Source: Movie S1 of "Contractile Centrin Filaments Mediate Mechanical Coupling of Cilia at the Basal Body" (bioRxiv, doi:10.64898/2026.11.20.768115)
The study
The authors examine what the calcium-binding protein centrin does at the base of the cilia in the green alga Chlamydomonas reinhardtii, comparing wild type with strains carrying point mutations in centrin.

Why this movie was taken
To record the ciliary beat directly in free-swimming cells. It is label-free, high-speed DIC; no fluorescent marker is used. Layout: four labelled columns, three representative cells (rows) each: wild type (CC-620); vfl2 + R97H; vfl2 + K105Q; vfl2. The vfl2 strain carries the centrin mutation E102K; the other two mutants keep E102K and carry a second point mutation, R97H or K105Q. Each recording was registered to cancel the cell's motion and rotated so that the anterior end points up; black corners come from this processing. Cilia appear as thin lines outside the cell body. Recorded at 1000 fps, shown at 500 fps (2 ms between frames), played at 30 fps. Each panel has its own clock in ms, starting at 0 and ending at about 494 to 514. Scale bar 10 µm.

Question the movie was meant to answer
How do the cilia of each cell move over time and relative to each other, and does this differ between strains?

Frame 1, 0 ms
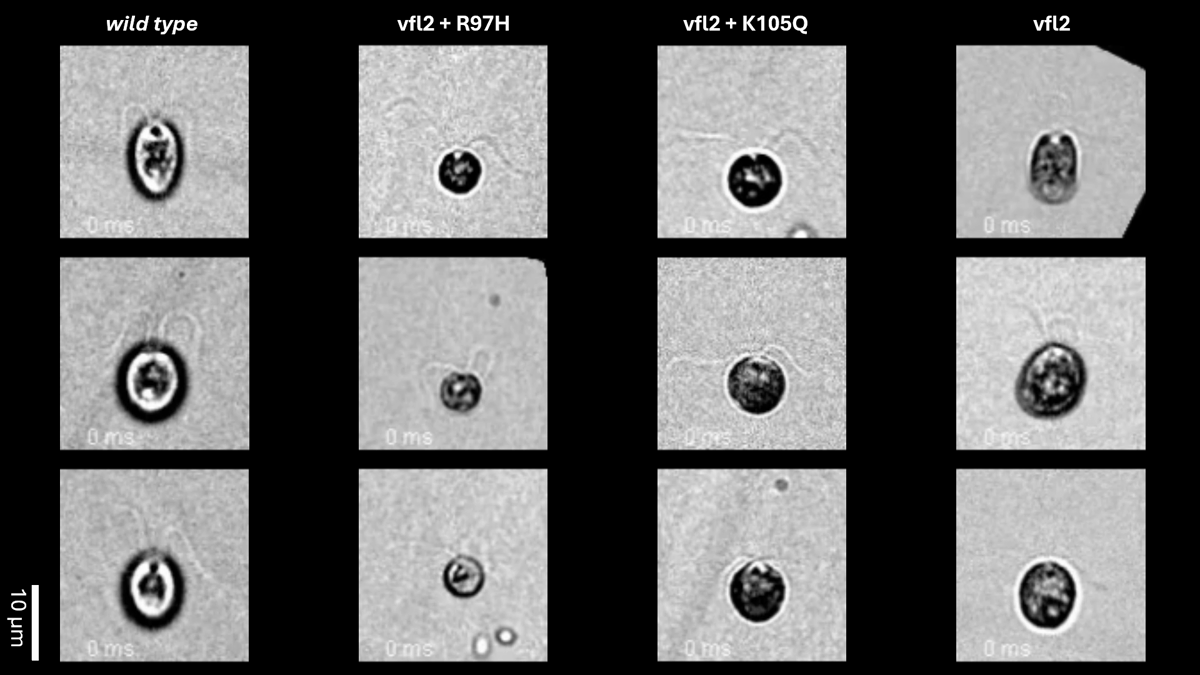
Each *Chlamydomonas* cell swims by pulling with cilia rooted at its anterior end. Dynein motors slide the axoneme's microtubule doublets, and other axonemal structures convert that sliding into bends. In wild type, two cilia normally perform a breaststroke at roughly 50 to 60 Hz: a nearly straight power stroke sweeps rearward, then a bent recovery stroke returns close to the body. At 2 ms per frame, one such cycle should span about 8 to 10 frames.

Centrin, a calcium-binding protein, is found in the distal striated fiber joining the two basal bodies, in the nucleus-basal body connectors and in the transition zone. Earlier work on vfl mutants links damaged basal-body connections to variable ciliary number and poor coordination. The experiment asks whether E102K disturbs the beat and whether R97H or K105Q restores it.

The cells are captured mid-stroke, with bends frozen at different phases. Wild-type cilia arch or extend on both sides of the anterior. The upper two K105Q cells hold one cilium outstretched and the other curved, as does the middle vfl2 cell. The other vfl2 cells show only faint cilia, possibly out of focus, so number is uncertain. One instant cannot distinguish lost synchrony from a momentary phase difference.

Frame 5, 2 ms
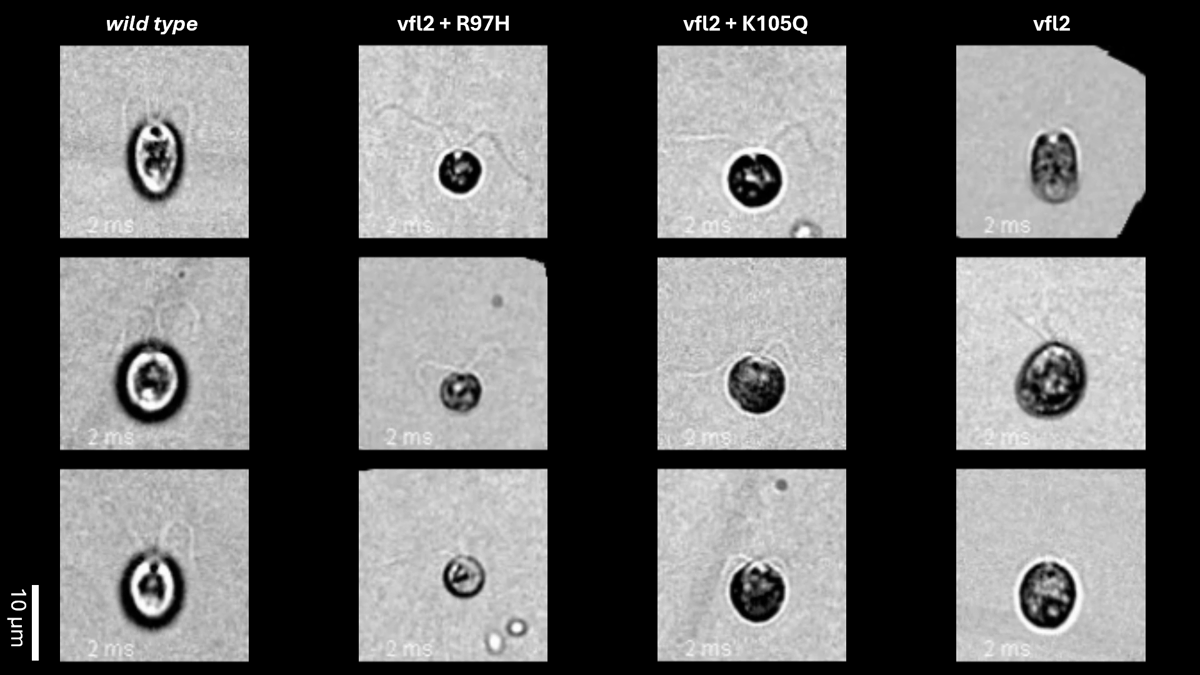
Dynein-driven bends have advanced along the cilia in several cells, with no lasting change in beat pattern yet. Two milliseconds is roughly a tenth of a wild-type cycle, enough for local sliding to reshape a cilium. In the lowest wild-type cell, one cilium goes from reaching outward to a hooked arch, while the upper cell holds arches on both sides, compatible with paired beating.

The upper R97H cell now shows two long, wavy cilia spreading to opposite sides. In the upper K105Q cell, one cilium stays nearly straight while its partner lifts and re-bends. In the middle K105Q cell, the outstretched cilium drops slightly while the other remains arched. These cilia are therefore still at different phases, but so short an interval cannot show whether coupling is lost.

In the middle vfl2 cell, one cilium tilts further outward as its power stroke begins, while the looped partner beside its base unbends into a short upright hook. This cell therefore has at least two cilia, caught at different stages of the beat.

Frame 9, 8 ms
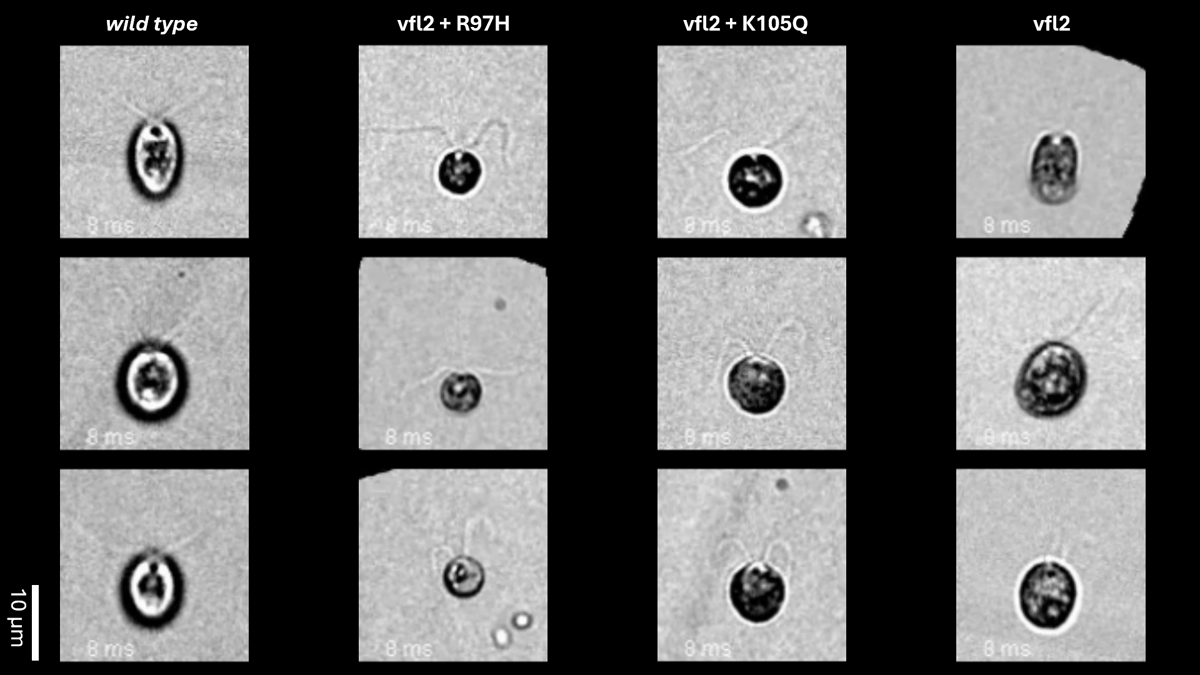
Wild-type cells pass together from the end of recovery into the power stroke. In the upper and lowest cells, the arched cilia unbend and spread to both sides of the anterior within 6 ms, about a third of an expected cycle. Dynein sliding is probably switching between opposing sets of doublets, with the two axonemes switching nearly together.

Pairing also occurs in double mutants. The middle R97H cell sweeps both cilia down to its sides, the lowest K105Q cell raises two matching arches, as in recovery, and the middle K105Q cell, mismatched at the start, now also holds an arch on each side. The upper R97H cell differs, holding one cilium outstretched beside a hooked partner. E102K with either second mutation therefore still permits paired movement, though not in every cell here.

The middle vfl2 cell moves its two cilia in turn: one finishes its outward sweep by 4-6 ms, while the other is only standing upright, and this second cilium then swings out to the opposite side by 8 ms. The strokes are complete enough, but their timing is not shared.

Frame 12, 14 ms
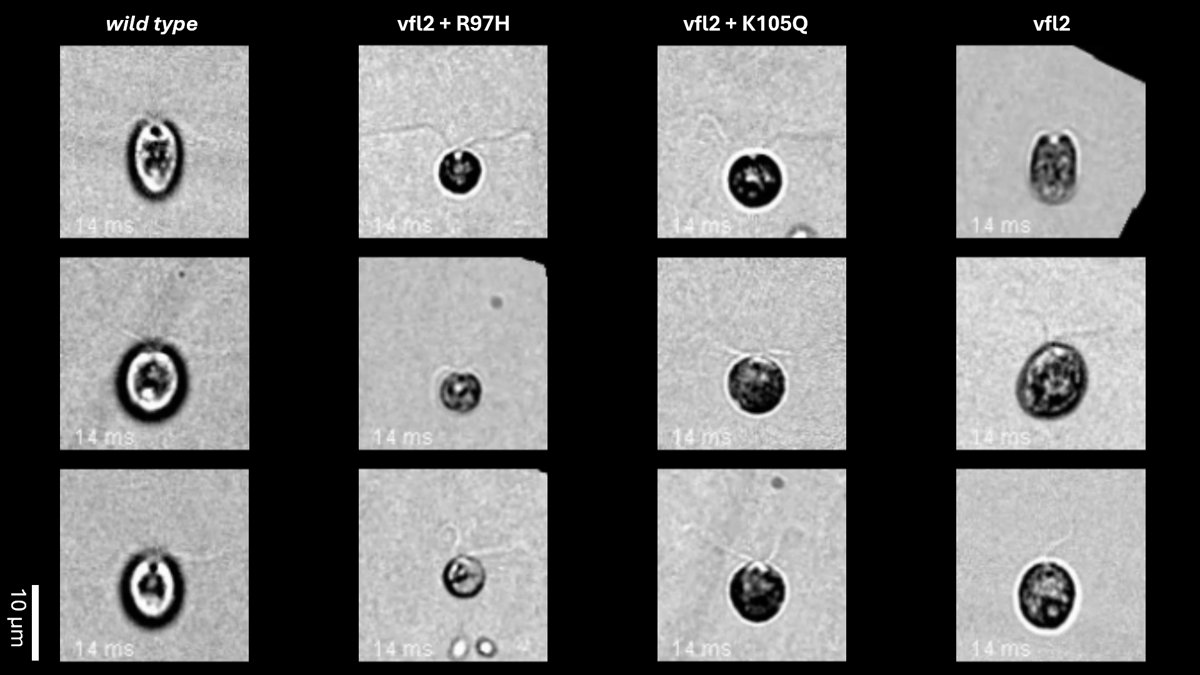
Two of the wild-type cells carry both cilia through the power stroke together: in the upper cell the raised pair sweeps out to the sides within 6 ms, and the lowest cell does the same. Sliding is probably switching at nearly the same time in both axonemes. The middle wild-type cell is less even: one cilium is outstretched at 10-12 ms, when its partner is not yet seen opening.

In the double mutants, timing varies between cells. The middle K105Q cell sweeps both cilia down almost together, so its partners can realign within a stroke. The upper R97H cell opens its hooked cilium while the other simply stays outstretched, hardly changed since 4 ms. The lowest R97H cell extends one cilium while the other stays hooked, and the upper K105Q cell lowers one as its partner re-bends. The lowest K105Q pair leaves matching arches with one cilium leading by about 4 ms.

The middle vfl2 cell swings one long cilium down sideways while its partner, hooked at 10-12 ms, straightens into a short upright segment. One is in its power stroke as the other finishes recovery, as expected if the two are poorly coupled.

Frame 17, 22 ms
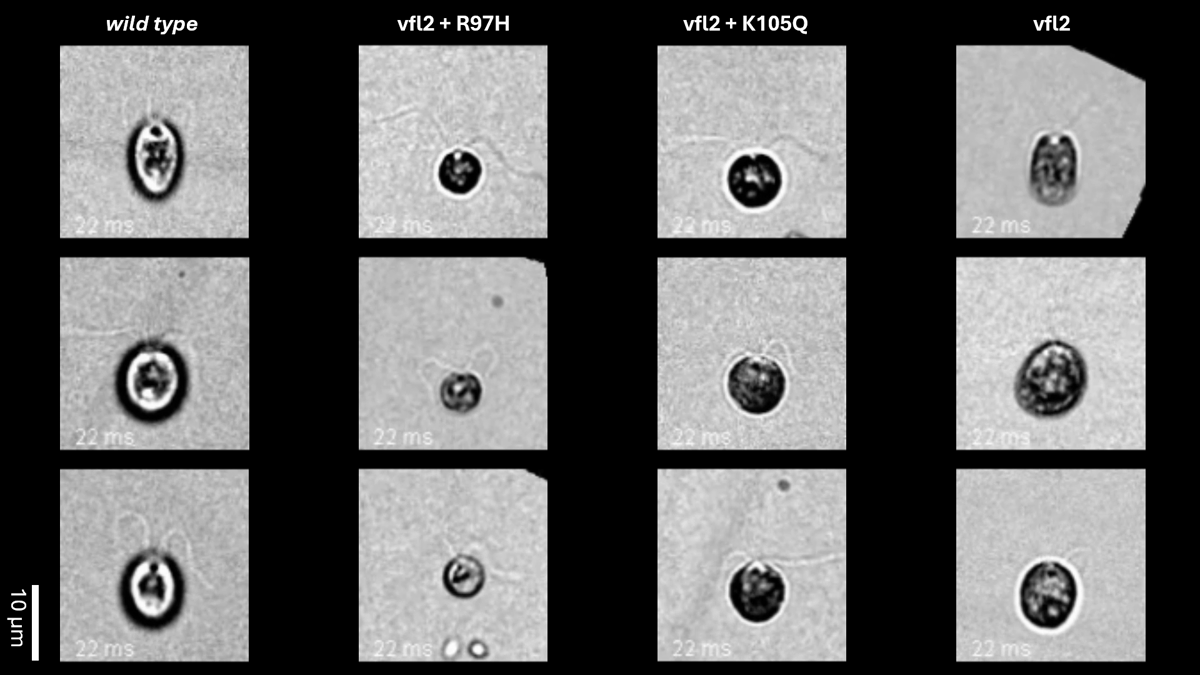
Two wild-type cells complete a paired recovery stroke: in the upper and lowest cells, the lowered cilia return as arches on both sides by 20 to 22 ms. Both held similar arches near the start, so one cycle takes roughly 20-22 ms, consistent with 45-50 Hz. The middle wild-type cell is out of step here, one cilium outstretched at 18-22 ms while its partner already folds back.

Of the double mutants, the middle R97H cell also raises both cilia into arches, one slightly ahead. In the lowest K105Q cell the pair separates: the leading cilium is outstretched at 14 ms and re-arched by 22 ms, when its partner is still outstretched. The upper R97H cell keeps one cilium outstretched while the other finishes a power stroke and begins to fold. Each strain can evidently still bend its axonemes, so these differences probably reflect weaker coupling or unequal beat frequencies.

The middle vfl2 cell shows its two cilia spread in a V at 16 ms, one beginning the sweep it last made at 2 ms. The lowest vfl2 cell shows an upright, S-shaped cilium at 14-18 ms and another arching lower beside it at 22 ms, so it too has at least two. The upper vfl2 cell swings one clearly visible cilium.

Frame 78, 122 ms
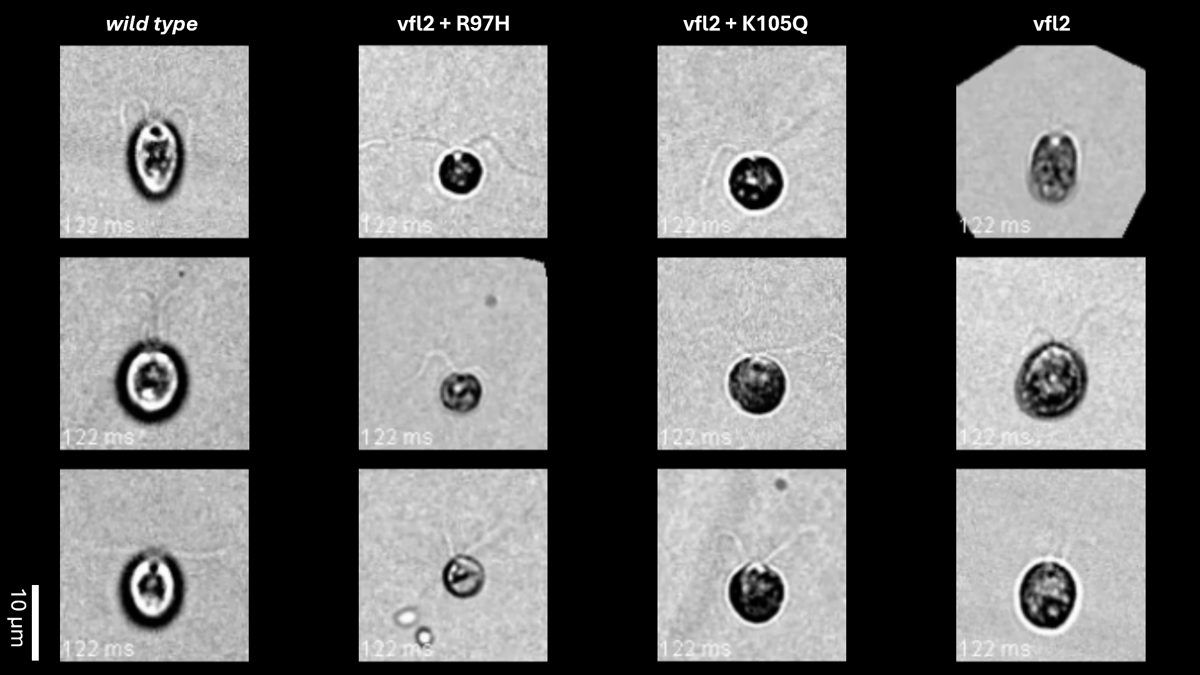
About 100 ms, or five beats, later, the wild-type cells couple their two cilia. Both are arched in the upper cell, raised in the middle cell, which has been in step since about 38 ms, and spread sideways in the lowest.

The middle vfl2 cell has shifted phase. Around 46-66 ms one cilium led its partner by only 3-4 ms; it then beat more slowly, trailed by about 4 ms at 84-88 ms, and now trails by 8-10 ms. One cilium starts its rearward sweep near 96 and 112-114 ms, the other near 106 and 122 ms, so they run roughly half a cycle apart, each cycling in 16-18 ms, faster than wild type. Their motors drive full bends, so timing between the axonemes is the likelier defect, probably from altered basal-body coupling.

The upper R97H cell has held one cilium outstretched, barely moving, while its partner made four beats of about 24 ms. The middle R97H cell lost its early pairing by about 45 ms; at 122 ms one cilium arches while the other lies folded against the body. The middle K105Q cell beat in step until about 70 ms, slipped near 86-104 ms and has nearly realigned. Steady rhythm in both cilia, and agreement between them, can therefore fail separately.

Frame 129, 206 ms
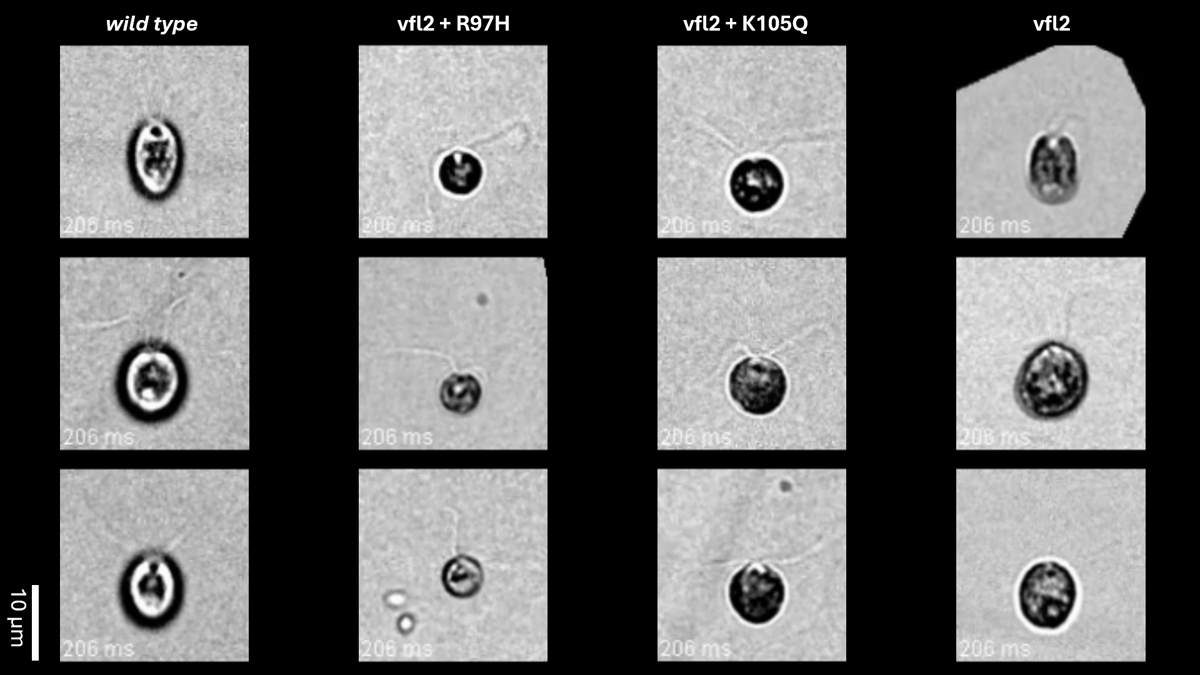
The middle vfl2 cell still beats its two cilia out of step. One starts its rearward sweep near 184 and 200 ms, the other near 190 and 206 ms. Both still cycle in about 16 ms, but the second now trails by roughly 6 ms, against 8-10 ms earlier. The offset has held for about five beats, making rapid drift less likely; weak residual coupling is possible.

The upper vfl2 cell re-forms the same arch near 180, 194 and 206 ms, a faster 12-14 ms cycle on one visible side. In other work, a trans cilium left without its partner can also beat faster [PMC3973360].

The upper and lowest wild-type cells open matched arches by 206 ms, but the middle one has slipped twice: one cilium is outstretched at 142 and again at 204 ms while its partner is already folding, with realignment at 168-180 ms between.

The lowest R97H cell has settled into alternation, one cilium extended at 146-150 ms and the other at 156-160 ms, each cycling in about 26 ms. The upper R97H cell lets its long-outstretched cilium sink and fold beside the body by about 172 ms, while its partner keeps beating. The middle K105Q cell slips again near 198-206 ms. Coordination thus fails in different ways across these cells.

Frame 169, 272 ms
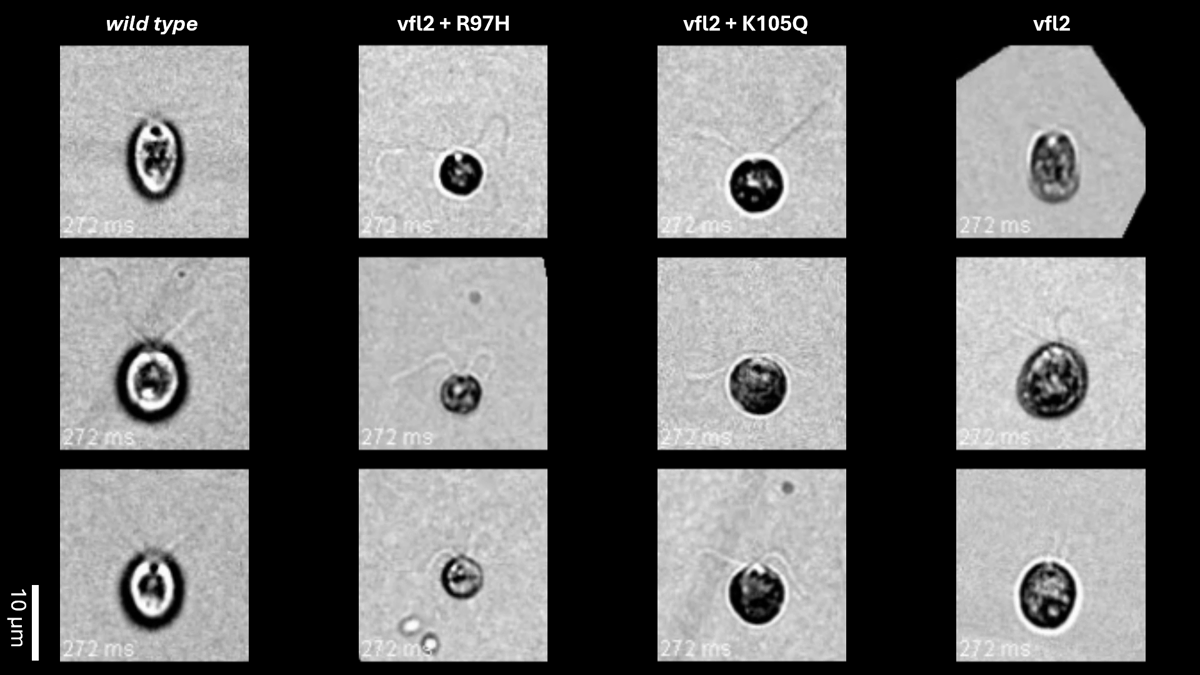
The middle vfl2 cell keeps its two cilia out of step. One stands upright at 252 and 268 ms, its partner at about 258 and 274 ms, so each cycles in about 16 ms with a lag of 6-7 ms, more than a third of a cycle. Similar lags have recurred since about 100 ms, some ten beats. Two uncoupled cilia would need almost identical frequencies to do this, so weak coupling that favours an offset becomes more plausible. Antiphase beating also occurs in the *Chlamydomonas* mutant ptx1 [PMC7616080].

The upper vfl2 cell extends its visible cilium near 254-256 and 268 ms, matching its fast cycle. The upper wild-type cell re-forms paired arches near 246 and 266 ms, and the lowest near 244 and 266-268 ms, holding their 20 and 22 ms rhythms. The middle wild-type cell lags on one side at 228-236 ms, then pairs again by 244 ms.

The upper K105Q cell now holds one cilium spread forward with little movement from about 208 ms, while its partner completes beats of about 24 ms; the apparent symmetry at 272 ms is therefore a moving cilium passing a nearly still one. The middle R97H cell shows both cilia at different stages, and the lowest K105Q cell extends one beside a folded partner.

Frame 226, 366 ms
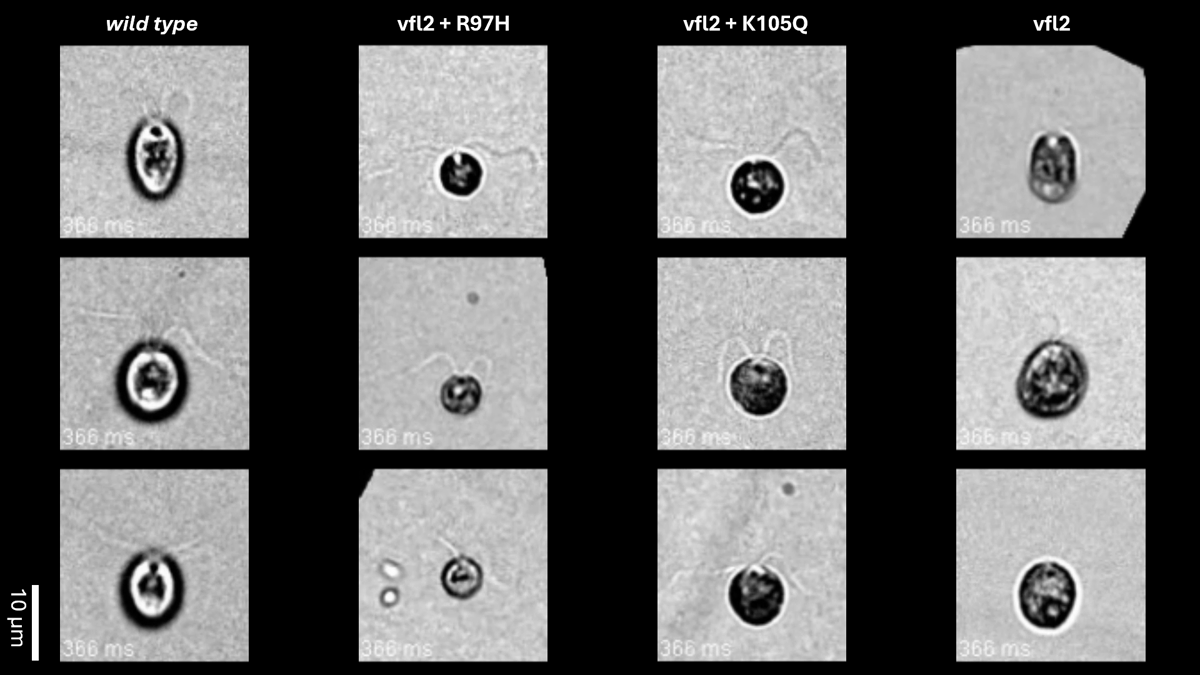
The middle vfl2 cell keeps its offset. One cilium starts its rearward sweep at 336-338 and 352-354 ms, the other at 342-344 and 358-360 ms. Each therefore still cycles in roughly 16 ms, and the second lags by about 6 ms. The recurrence of this offset since about 100 ms, some sixteen beats, makes two free-running cilia less likely and residual coupling more likely. The upper vfl2 cell's visible cilium again beats faster, in about 14 ms.

The upper and lowest wild-type cells repeat paired arches about every 20 and 22 ms. The middle wild-type cell instead slips repeatedly, one cilium lagging its partner near 326-336 ms and again at 366 ms; unequal beat rates or steering could explain this.

The middle K105Q cell pairs for several beats and slips between: arches match at 276-282 ms, one cilium runs ahead near 298-306 ms, and arches match again at 346 and 366 ms. The faster cilium thus gains a beat and coupling then recovers. The middle R97H cell behaves more like two independent oscillators: one cilium extends every 18-20 ms, the other about every 25 ms, so they coincide at 334-336 ms only in passing. The lowest K105Q cell is again mismatched. Coupling thus differs between cells and over time, while bending persists.

